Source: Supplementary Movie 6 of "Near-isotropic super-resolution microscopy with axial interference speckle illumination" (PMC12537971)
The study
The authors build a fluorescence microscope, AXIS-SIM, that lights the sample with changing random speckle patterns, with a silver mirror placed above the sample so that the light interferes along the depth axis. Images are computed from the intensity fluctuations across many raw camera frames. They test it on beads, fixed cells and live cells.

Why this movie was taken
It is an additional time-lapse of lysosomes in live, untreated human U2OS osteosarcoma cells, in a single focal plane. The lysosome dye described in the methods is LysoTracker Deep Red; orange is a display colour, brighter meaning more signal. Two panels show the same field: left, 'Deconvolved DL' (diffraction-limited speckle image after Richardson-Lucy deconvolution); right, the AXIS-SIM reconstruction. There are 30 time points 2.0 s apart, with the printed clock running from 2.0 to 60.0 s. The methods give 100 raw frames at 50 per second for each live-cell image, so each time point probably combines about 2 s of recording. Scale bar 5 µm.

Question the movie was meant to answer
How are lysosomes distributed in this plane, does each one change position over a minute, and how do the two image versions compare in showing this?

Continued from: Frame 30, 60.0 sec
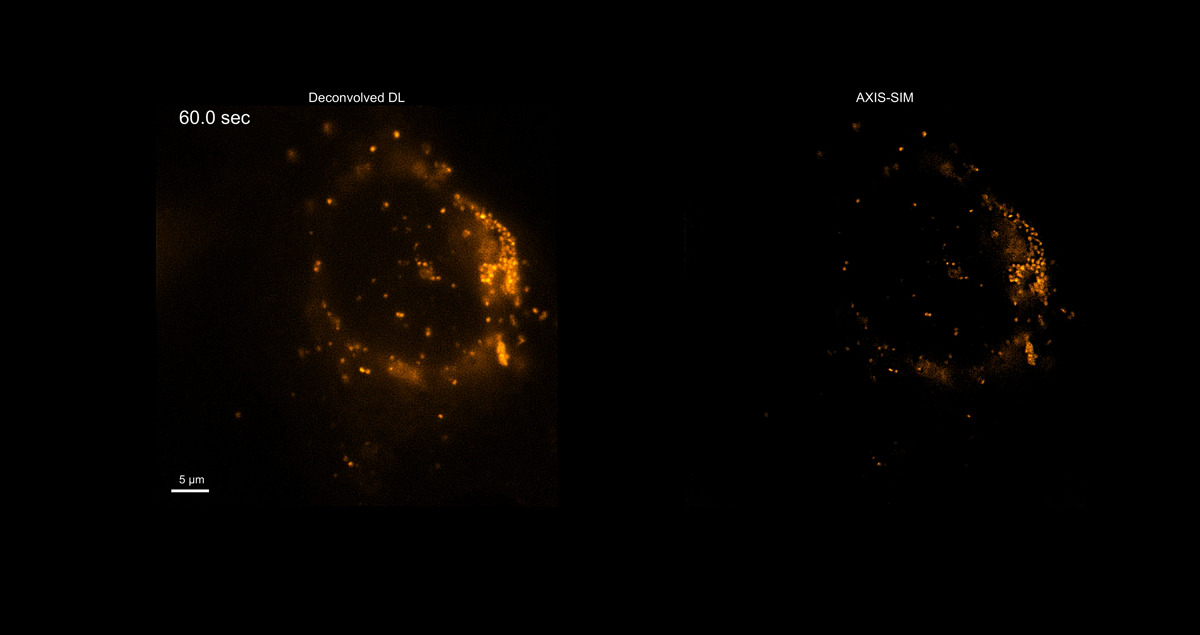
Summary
Lysosomes take up LysoTracker because their V-ATPases keep them acidic. In other work, most LysoTracker-labelled vesicles are held in a quiet cloud near the nucleus while the sparse outer ones move [PMC4930482], and ER tethers such as SNX19 restrain them [PMC8316374]. In this cell most stayed confined for the minute: the ring-like cluster and single puncta over the nucleus, and most of the upper crowd, kept their neighbours from 2 to 60 s. A minority moved. One small lysosome ran nearly 6 µm along the upper cell margin toward the crowd between 2 and 18 s, reaching about 0.55 µm/s and then stopping. Another slid 0.9 µm along the nuclear rim by 10 s, then faded by 18 s, probably leaving the plane. The crowd's lower outer lobe drew inward by about half a micrometre between 18 and 34 s, separating from its tip lysosome, and spread back by 58 s. A lysosome on its flank moved out 1.1 µm between 24 and 34 s and partly returned. The topmost lysosome nearly vanished from AXIS-SIM at 34 s and partly recovered by 42 s, which fits a change of depth better than lost acidity. Beside the elongated cluster, one lysosome stretched at 58 s and was compact at 60 s, when its neighbour stretched.

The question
The movie answers this partly. Distribution is clear from 2 s onward: lysosomes concentrate on one nuclear flank, with scattered organelles around the rim, over the nucleus and farther out. Position change is answered for isolated lysosomes: 2, 18 and 60 s show that most over the nucleus stay put, while the margin run, the rim slide and the outlying creep of about 0.5 µm show exceptions. It is not answered for every lysosome, because some leave the plane, crowded neighbours could exchange unnoticed, and each image probably averages about 2 s. AXIS-SIM separates crowded neighbours better and suppresses haze. Its total signal, however, falls by more than half between 26 and 36 s and recovers only slightly, while the deconvolved signal stays within about 10%. Disappearance from AXIS-SIM alone, as at 34 s, is therefore not proof of loss or even of defocus.

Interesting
First, the crowd's outer lobe withdraws and returns as a group (18, 34 and 58 s). Moving cytoplasm, an unlabelled organelle pressing from inside, or coordinated pulling could do this. Confidence in the rearrangement is high, because both image versions show it, and in its cause low. Imaging ER, mitochondria and microtubules with the lysosomes would test it.

Second, the crowd curves around a hazy zone with few sharp lysosomes beside the nucleus (2, 34 and 60 s). This zone could hold the centrosome and Golgi. Confidence is high for the arrangement and low for its identity. Pericentrin and Golgi markers would test it, and dynein inhibition or nocodazole would show whether transport maintains it and drove the early run.

Third, a ring-like cluster lies within the nuclear outline throughout. Its lysosomes may surround another organelle or sit in a nuclear fold; an enlarged vacuole with a bright rim is also possible. Confidence in its persistence is high, but in any explanation low. Three-dimensional imaging with lamin, LAMP1 and lipid-droplet labels could distinguish these.

Fourth, lysosomes beside the elongated cluster stretch in turn at 58–60 s. This could be tubulation, motor pulling or motion during exposure. Confidence is low, since each stretch is clearest at one time point. Faster imaging of LAMP1 with microtubules, with and without kinesin-1 inhibition, would test it.

